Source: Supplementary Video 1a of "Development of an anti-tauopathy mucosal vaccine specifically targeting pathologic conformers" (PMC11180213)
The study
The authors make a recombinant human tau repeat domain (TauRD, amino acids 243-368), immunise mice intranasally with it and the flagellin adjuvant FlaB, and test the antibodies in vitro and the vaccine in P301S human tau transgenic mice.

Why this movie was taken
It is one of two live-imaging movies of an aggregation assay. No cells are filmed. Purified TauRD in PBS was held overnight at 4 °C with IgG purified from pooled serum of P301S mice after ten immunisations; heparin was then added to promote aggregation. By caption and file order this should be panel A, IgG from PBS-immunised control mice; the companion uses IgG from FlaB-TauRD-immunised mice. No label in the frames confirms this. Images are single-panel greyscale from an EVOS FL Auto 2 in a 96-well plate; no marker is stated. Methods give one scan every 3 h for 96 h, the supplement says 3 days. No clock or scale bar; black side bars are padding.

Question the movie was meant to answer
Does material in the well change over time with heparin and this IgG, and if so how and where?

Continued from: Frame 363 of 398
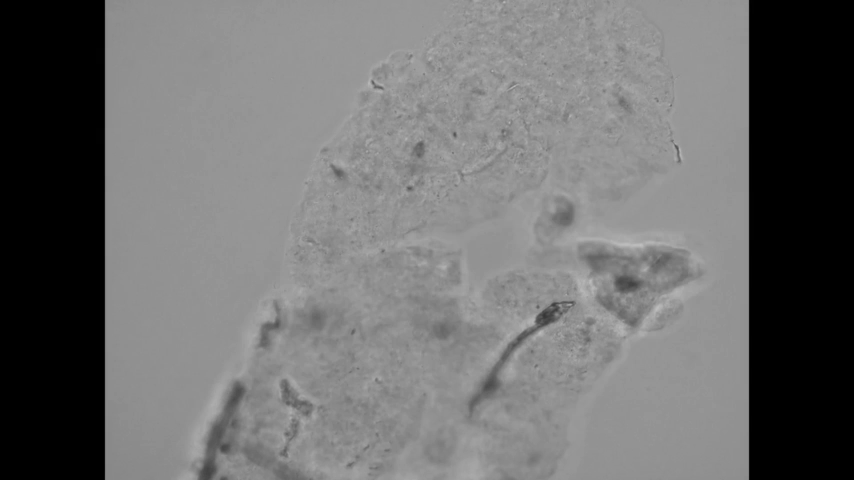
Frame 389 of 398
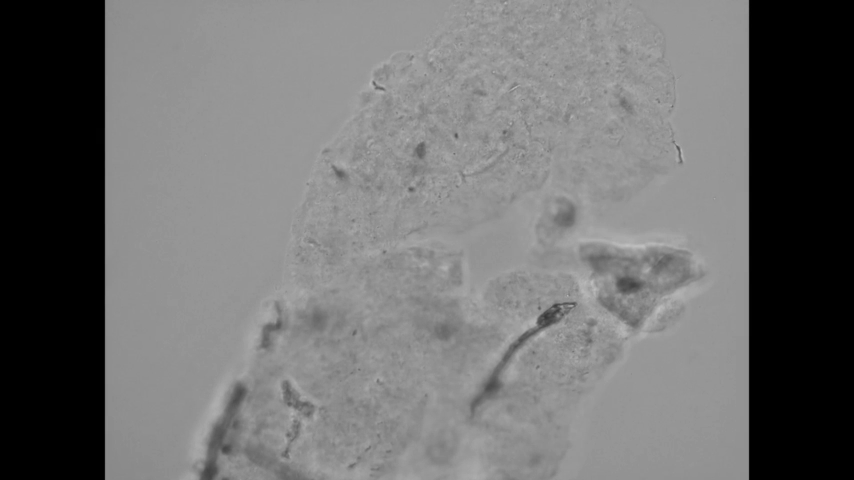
The condensed material still takes on no visible TauRD as the record nears its end. The specks and short rods in the sheet, the granules in the lobe beneath the strand and the flake's inclusion persist at much the same focus without enlarging or merging, over probably two scan steps, or about 6 h. Slight softening of the lobe's granules at the end is too small to count as dissolution.

The whole mass moves very slightly in two equal steps, one at each new scan, with its parts keeping their spacing, and ends close to its position at the start. Stepwise, rigid movement fits stage error between scans better than the sheet drifting or contracting, though a shift of the sheet between scans would look the same.

This well therefore shows no convincing visible aggregation after imaging began, even though control IgG would be expected to oppose it little. TauRD may have clumped earlier, formed filaments below resolution, or failed to assemble; without an amyloid-specific readout, the movie cannot assess IgG inhibition.

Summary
TauRD is a disordered, positively charged fragment. In other assays, heparin promotes its assembly, and the VQIINK and VQIVYK motifs form β-sheet in the filaments (PMC6375701). Antibodies to the repeat domain reduced heparin-driven aggregation of full-length tau over days, compared with control IgG (PMC7001291).

Here, a granular sheet, strand, branched deposit and flake were present from frame 1 and gained no visible mass. The movie holds 33 scans for about 12 frames each. At 3 h apart they span 96 h, placing frames 77, 195, 315 and 389 near 18, 48, 78 and 96 h; a 3-day run would shorten these times by a quarter. Specks, the flake's inclusion and the branched deposit changed reversibly, with focus. The upper-sheet specks and lower rods were there at the start.

The whole mass crept as one piece from the first scans, by about 1% of the field's width, while the fluid brightened. Both reset near frame 351. The companion well did the same at the same scan, which points to stage and illumination, not remodelling or clouding.

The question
The movie answers partly. At this resolution, the material does not convincingly change with heparin and this IgG: frames 1, 77 and 184 show the same sheet, strand and particles at similar focus, frames 195 and 315 match in another focal state, and frame 389 keeps the same bodies at a slightly different focus. Relative to the fluid, the light passing the sheet stays within about 3%. No site grows, and the fluid collects no persistent aggregates.

It does not answer whether TauRD aggregated. Protein may have clumped before imaging, formed unresolved filaments or failed to assemble. The companion well does not settle it. It lacks such a sheet but holds a bent, strand-like fragment from frame 1. A clump enters its view only near the end and lies elsewhere in the next scan, so it is probably loose material, not growth on the spot. With IgG identities inferred from caption and file order, one field per well, no no-heparin control and no amyloid readout, the pair cannot show inhibition or its absence.

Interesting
First, the angular flake holds a compact inclusion that keeps its size and place (frames 195 and 315). It could be the nucleus of a shed squamous cell, meaning some material is contamination. I am moderately confident; a dense protein clump remains possible. DNA and keratin staining, plus a buffer-only well, would test it.

Second, the strand keeps its shape and a swollen end with bright, vacuole-like spaces. Such a body is unlike a single tau filament, which is far too thin to see, so a fibre, cell debris or microbial contaminant seems likelier than a filament bundle. Confidence is low to moderate. Anti-tau labelling, an amyloid dye and chitin staining would help separate these.

Third, specks and rods lie mainly in or along the sheet, at heights different from the flake's. The sheet may be a preformed TauRD–IgG or heparin precipitate that trapped protein, or unrelated debris. Confidence is low. Imaging before heparin, omitting each component, and labelling TauRD and IgG would identify it.

